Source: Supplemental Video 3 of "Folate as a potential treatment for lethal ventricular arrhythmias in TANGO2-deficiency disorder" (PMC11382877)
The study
The authors make induced pluripotent stem cells from two patients with TANGO2-deficiency disorder, differentiate them into cardiomyocytes (iPSC-CMs), and compare them with isogenic controls in which TANGO2 is restored, to study the arrhythmias of the disease.

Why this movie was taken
It is part of the basic characterisation of the cell lines. It shows living human TAN016 iPSC-CMs (homozygous deletion of TANGO2 exons 3–9) after differentiation and replating, infected with an adenovirus expressing wild-type TANGO2 with a C-terminal 3XFLAG tag (Ad-WT). A companion movie shows the same line with a GFP control virus. Single panel, greyscale transmitted light (phase-contrast in appearance; the method is not stated), no fluorescent marker shown, black bars at the sides. No clock or scale bar; frame interval, playback speed and magnification are not stated. The file has many repeated frames (about 401 distinct of 940). No electrical pacing or drug is mentioned for this movie.

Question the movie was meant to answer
Do these replated cells show any contractile activity of their own and, if so, where in the field and with what rhythm?

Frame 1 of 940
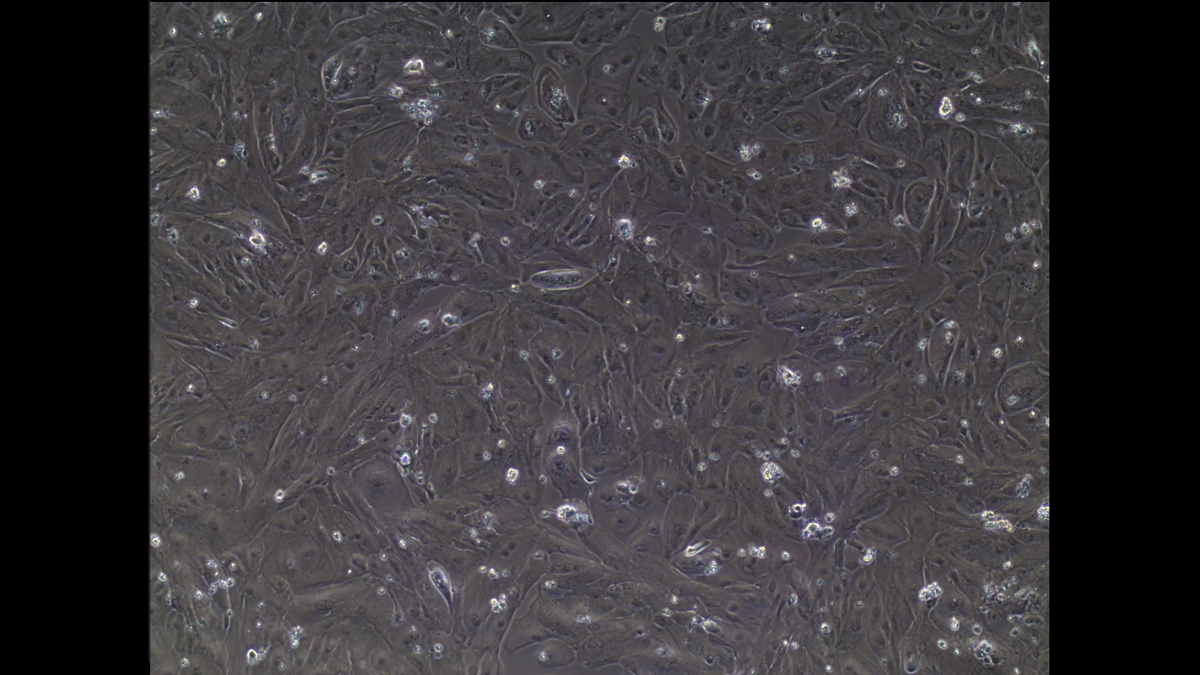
These human iPSC-derived cardiomyocytes have re-attached after replating and formed a nearly continuous sheet, broken by only a few small cell-free gaps. Immature heart cells like these often beat without pacing. With little inward-rectifier current to hold them at rest, they drift toward threshold through HCN current and calcium-driven sodium–calcium exchange. Each action potential opens L-type calcium channels, which trigger sarcoplasmic reticulum release. Calcium binds troponin and the sarcomeres shorten until it is pumped away. Gap junctions can pass excitation between neighbours, so a well-coupled sheet may beat as one, while poor coupling leaves separate islands.

These patient cells carry the TANGO2 deletion, and the virus is meant to return tagged wild-type protein, whose role is still debated but has been linked to lipid metabolism. Nothing here reports expression, so rescue in any given cell is assumed. The test is whether, where and how regularly they contract.

Most cells are flat and firmly spread, some broad with visible nuclei, others elongated and converging on shared points, probably along lines of tension. Shape alone cannot separate myocytes from stromal-like cells. Rounded, refractile cells, probably dead or poorly attached, lie scattered over the sheet. One still frame cannot distinguish rest from contraction.

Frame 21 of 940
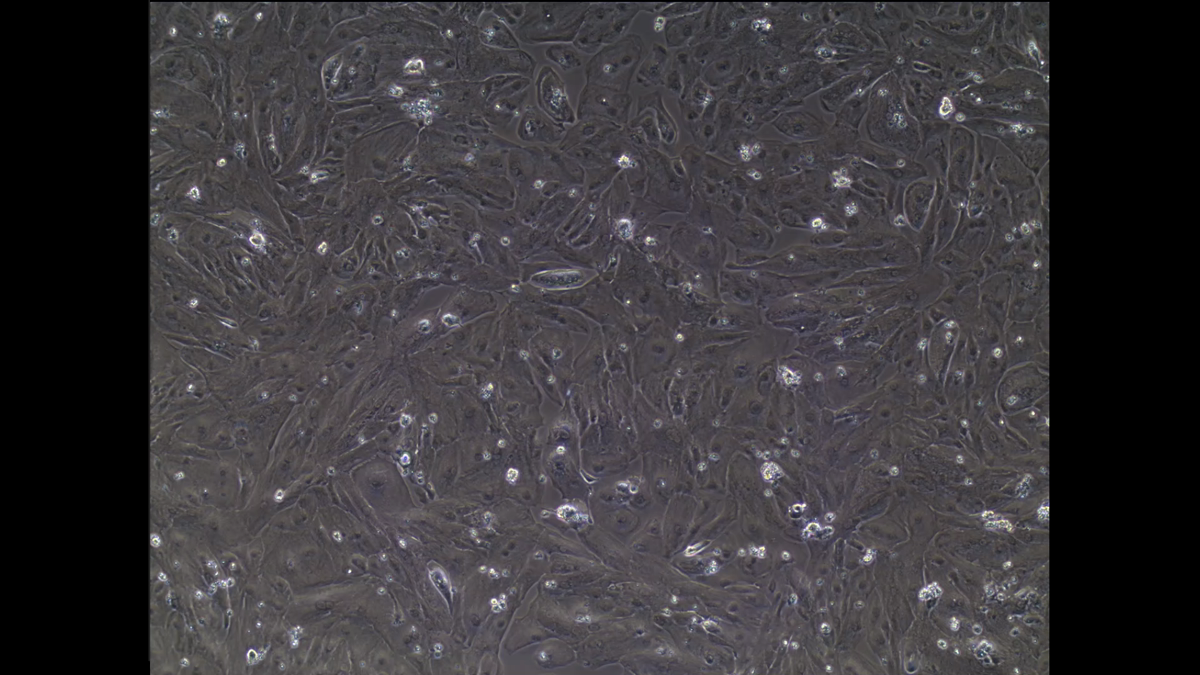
The sheet stays mechanically quiet over this short stretch. No cell visibly shortens, and the elongated cells that converge on shared points keep their length and spacing. The loose rounded cells on top, which would be tugged along by any strong contraction beneath them, also hold their places.

This fits a pause between beats, with cytosolic calcium low and few cross-bridges cycling, but equally a sheet that is not beating at all. Weak shortening could also be missed, because flat, firmly attached cells pull almost isometrically against a stiff dish, and electrical activity without contraction would not show here. With the frame interval unknown and many frames repeated, this stretch may be shorter than one beat cycle, so it says nothing yet about rhythm or about what the TANGO2 virus has done.

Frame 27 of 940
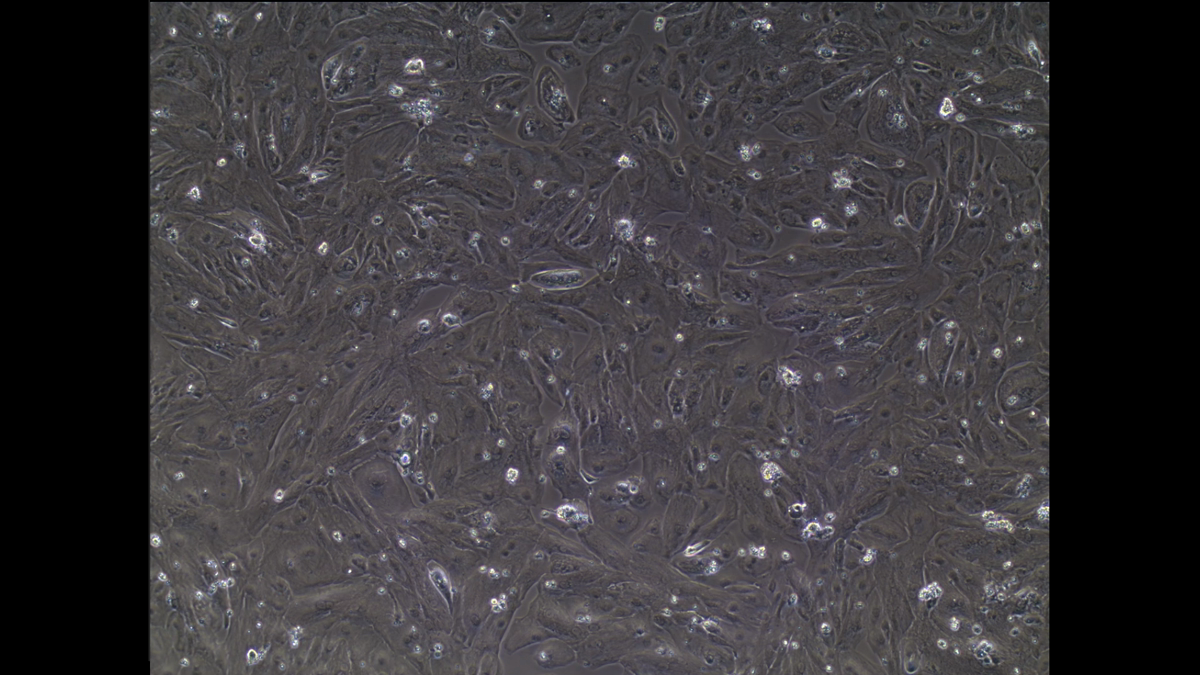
The sheet now contracts. After holding still through frame 25, cells across the whole field shift within a single step at frame 27, each by a small amount and in its own direction. Elongated cells lying between the gap and the converging patch slide along their own axis, while the anchored ends of that group barely move. Rounded cells lying on the sheet are tugged along. That combination fits many myocytes shortening at once: an action potential opens L-type calcium channels, the sarcoplasmic reticulum releases calcium, and the sarcomeres pull on neighbours through their junctions.

The shortening is nearly isometric, because flat, firmly attached cells turn most of their force into tension on the dish. Movement along the long cells is under one per cent of the group's length, so outlines hardly change and the twitch shows first as a slight change in texture and sharpness.

Cells so far apart moving together suggests that excitation is shared through gap junctions, though movement alone does not report voltage or calcium. A single onset gives no rhythm yet, and without a comparison it says nothing about TANGO2 restoration.

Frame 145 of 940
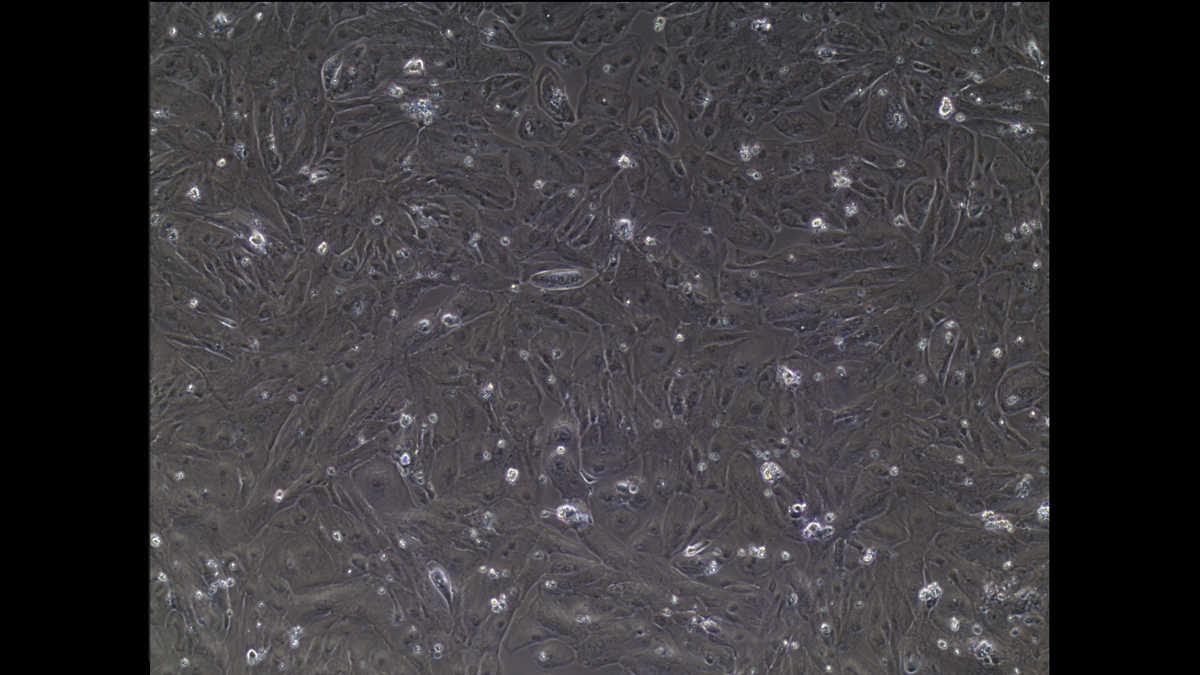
The sheet completes its contraction and relaxes. Shortening is greatest from about frame 33 to 45, half released by about frame 52 and mostly reversed by frame 61, as calcium is pumped back into the sarcoplasmic reticulum and out of the cells and cross-bridges detach. The long cells beside the converging patch slide back to where they began, and rounded cells on the sheet are carried with it and returned. This reversal is what a twitch should show and an image-quality change should not.

Relaxation is not a simple rewind. Around frames 65 to 80 many cells stand displaced in new directions, and one rounded cell near the field edge swings past its starting place before returning. Myocytes that relax at different speeds could do this: those still contracting would pull their already slack neighbours past rest. Elastic recoil of the sheet is another possibility.

By about frame 110 the sheet has settled at its starting length and stays quiet to frame 145. The broad nucleated cell below the fan barely moves throughout, so it is probably non-contractile or well shielded from its neighbours' pull.

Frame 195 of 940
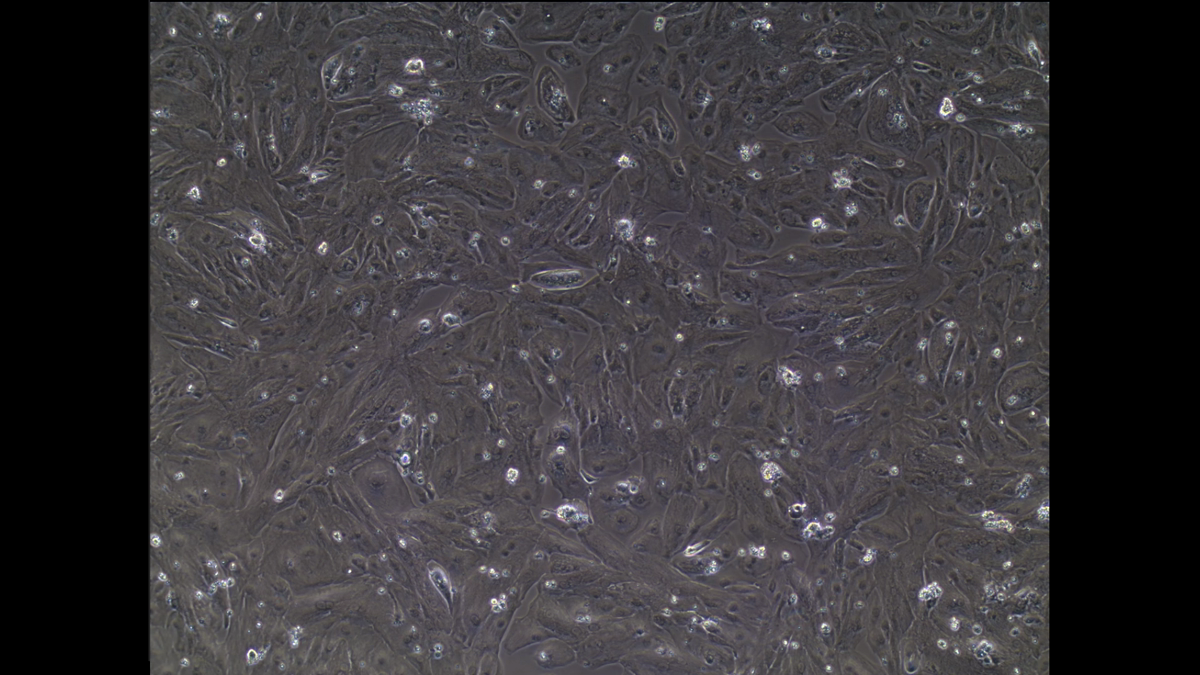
The sheet rests, then begins a second contraction at frame 195, about 168 frames after the first. Cells across the field shift in the same directions as before, so the same myocytes are pulling on the same attachments. Recurrence of one displacement pattern after a full relaxation shows repeated, spontaneous contraction, since no pacing is mentioned. In other iPSC-cardiomyocytes weak inward-rectifier current leaves the membrane depolarised and spontaneously active (PMC10751953), which would suit the quiet interval seen here.

The upper part of the field moves one step before the lower part. A wave of excitation could do that, but so could a camera that reads its image line by line, so no pacemaker side can be assigned.

Before this, from about frame 161 to 179, a granular clump on flat cells near one edge of the field shifts and returns while most of the sheet is still. It may mark a few myocytes firing on their own, with too little coupling to recruit the rest, but one such movement could also be a local tug or settling.

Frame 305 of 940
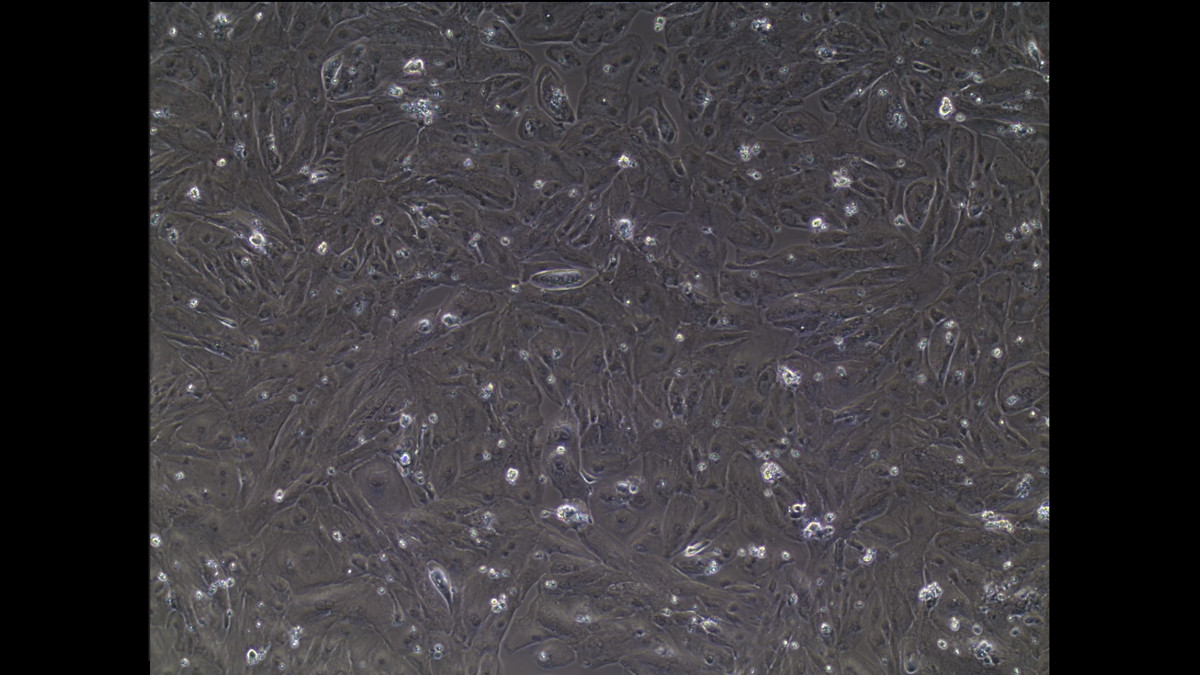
The sheet completes its second beat and returns to rest. Shortening peaks around frames 203 to 215, is half released by about frame 222 and is largely reversed by frame 231. The size and duration closely match the first beat, so calcium release, cross-bridge cycling and reuptake appear to run the same course each time.

The late phase also repeats. Around frames 240 to 250 cells stand briefly displaced in a second pattern, different from the contraction and close to that of the first relaxation, before settling by about frame 280. A repeatable second pattern favours fixed differences between cells, such as slower calcium reuptake or stiffer attachment in some places, over random jostling.

The sheet then holds its original resting length through frame 305. Gaps stay open and no slow tightening follows, so the myocytes relax fully between beats and show no sign of contracture. A few unattached bodies drift slowly and steadily whether or not the sheet is beating, as debris carried by the medium would. Attached rounded cells instead move and return with the sheet.

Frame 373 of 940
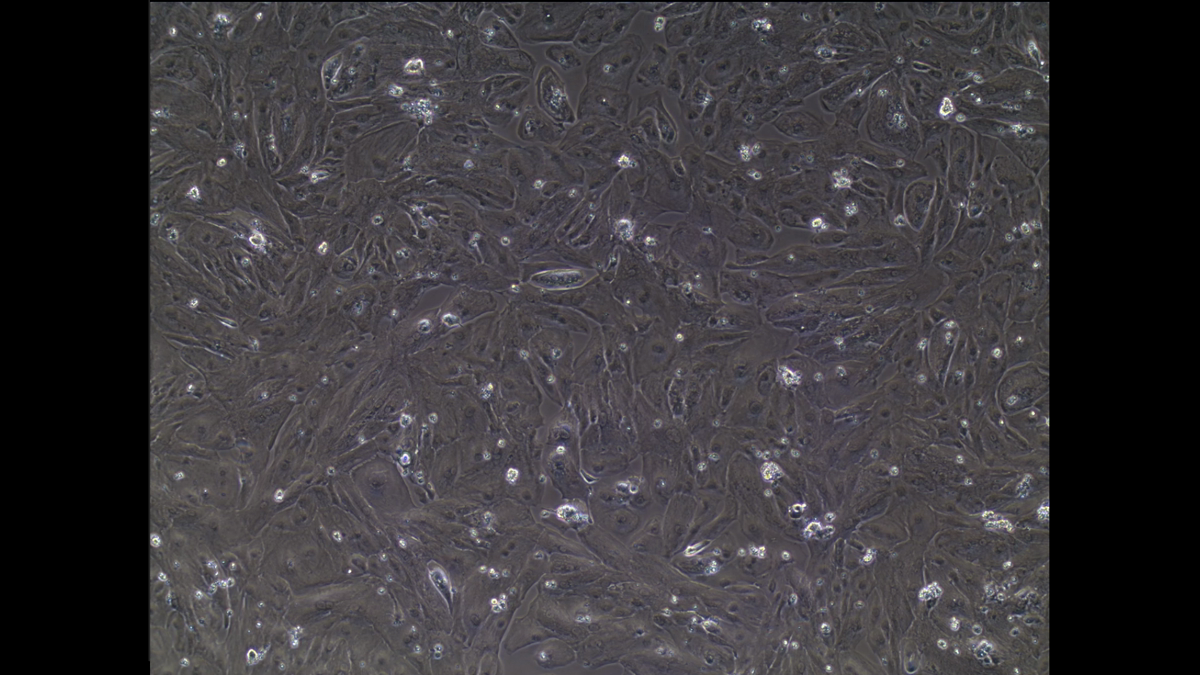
The sheet rests for most of this interval and starts its third contraction at about frames 371 to 373. That is roughly 176 frames after the second onset, slightly longer than the first interval of about 168. The rhythm so far is slow and fairly even, with a resting phase that takes up more than half of each cycle. At frame 373 shortening is only about a third developed, so the elongated cells have just begun to slide and the outlines still look at rest.

During the quiet phase, from about frame 317 to 340, two separate spots shift and recover without the rest of the sheet: the granular clump that moved before the previous beat, and another clump on a broad triangular cell near the far corner on the same side. Both follow the sheet's last beat by about 125 frames. They may be weakly coupled myocytes that are reset by the sheet but reach threshold sooner, or cells making an after-contraction from spontaneous calcium release. Movement cannot separate these, and either way the activity fails to recruit the sheet.

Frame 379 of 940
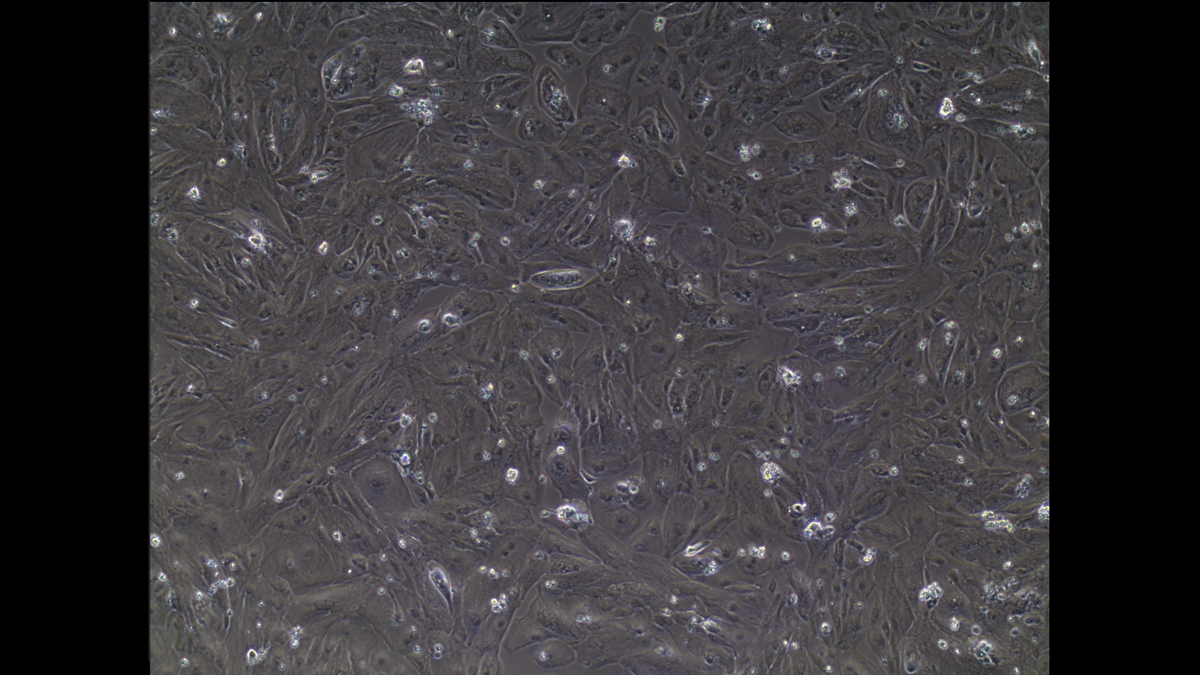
The sheet develops its third contraction over this short step. Movement rises from about a third of its full size to nearly all of it between frames 373 and 379, as sarcomeres shorten across the field. The long cells between the gap and the converging patch slide along their axis by nearly one per cent of the group's length, while its ends hold, so the pull is taken up inside the cells and their neighbours. The rounded pair beside the fan's small gap is dragged a fraction of a cell width.

The crisper outlines across unrelated cells are part of the same event: flat cells that shorten while anchored should thicken slightly, which would sharpen their edges in this kind of contrast. Fresh image detail may add to it. The widespread, near-simultaneous onset fits excitation shared through gap junctions. In another iPSC-cardiomyocyte sheet, one electrical wave produced contraction starting at several sites because cells differed in their delay from excitation to shortening (PMC7511828).

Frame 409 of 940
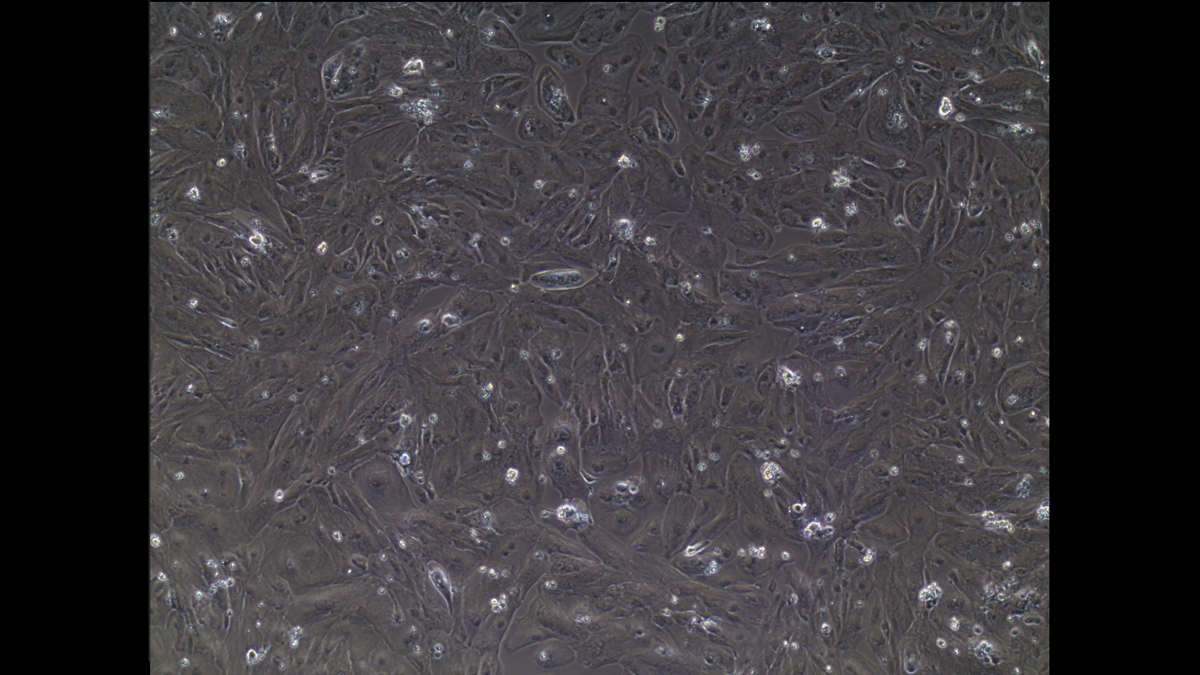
The sheet holds its third contraction, then relaxes. Shortening stays near its peak from frame 379 to about 393, is half released by about frame 402, and only about a tenth is left at frame 409. The long cells running into the converging patch slide back along their axis, while their shared meeting area stays nearly fixed. That meeting area therefore works as an anchor between opposing pulls and not as a point drawn inward, which is why watching it alone can make the patch look quiet.

The strongest movement lasts about as long as in the two earlier beats, near 26 frames at half height, although the preceding rest was a little longer. The calcium transient and cross-bridge cycle therefore seem steady from beat to beat at this rate. Release is nearly as fast as the rise, so calcium removal is not obviously delayed in the sheet as a whole, although single slow cells could be hidden by the average.

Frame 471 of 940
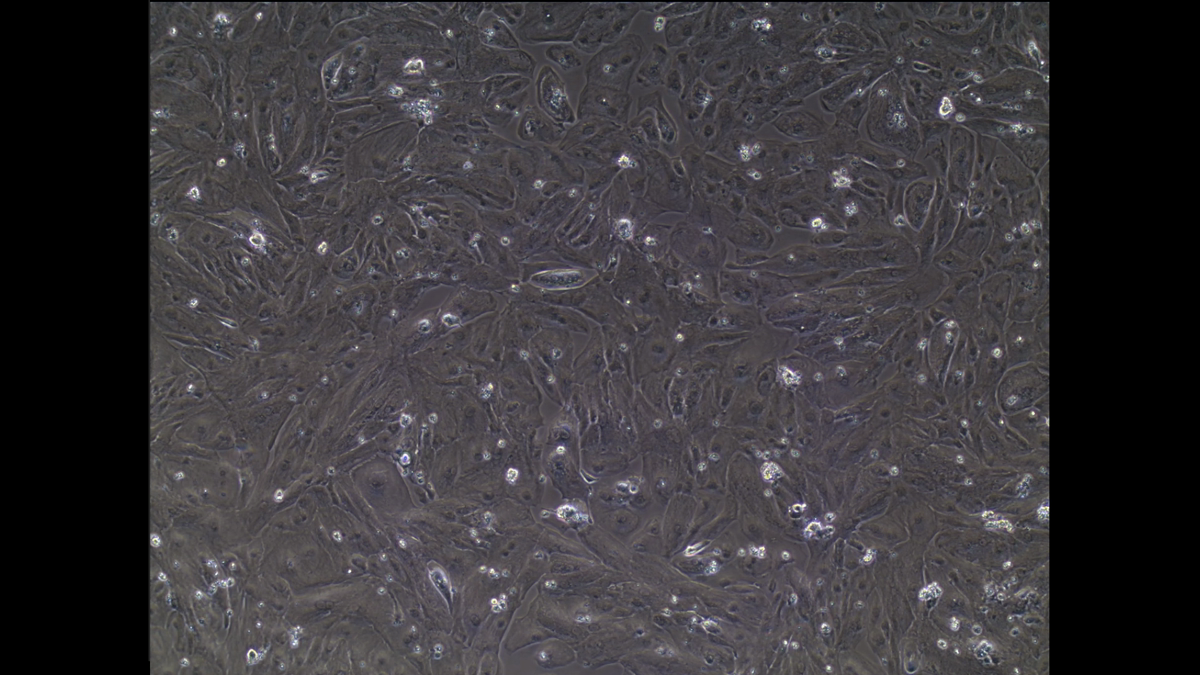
The sheet finishes relaxing and returns to rest. From about frame 415 to 440 many cells stand briefly displaced in the second pattern seen after both earlier beats, then settle by about frame 455 and remain quiet to frame 471. The recurrence strengthens the view that neighbouring cells release tension at different speeds, with those that stay contracted longest pulling the others past rest; elastic recoil could contribute.

The movement is uneven across the sheet. In the fan beside the small gap, the long cells move only weakly and their meeting point shows no repeatable shift, and the broad nucleated cell stays still. Other cells, including the rounded pair at the gap, are moved clearly with each beat. In other iPSC-cardiomyocyte monolayers, contraction is also spread unevenly through the field (PMC5805275). Quiet cells could be stromal-like, or myocytes balanced by equal pulls from both sides; outline alone cannot decide. The resting layout matches that before the beat, so no contracture is building.

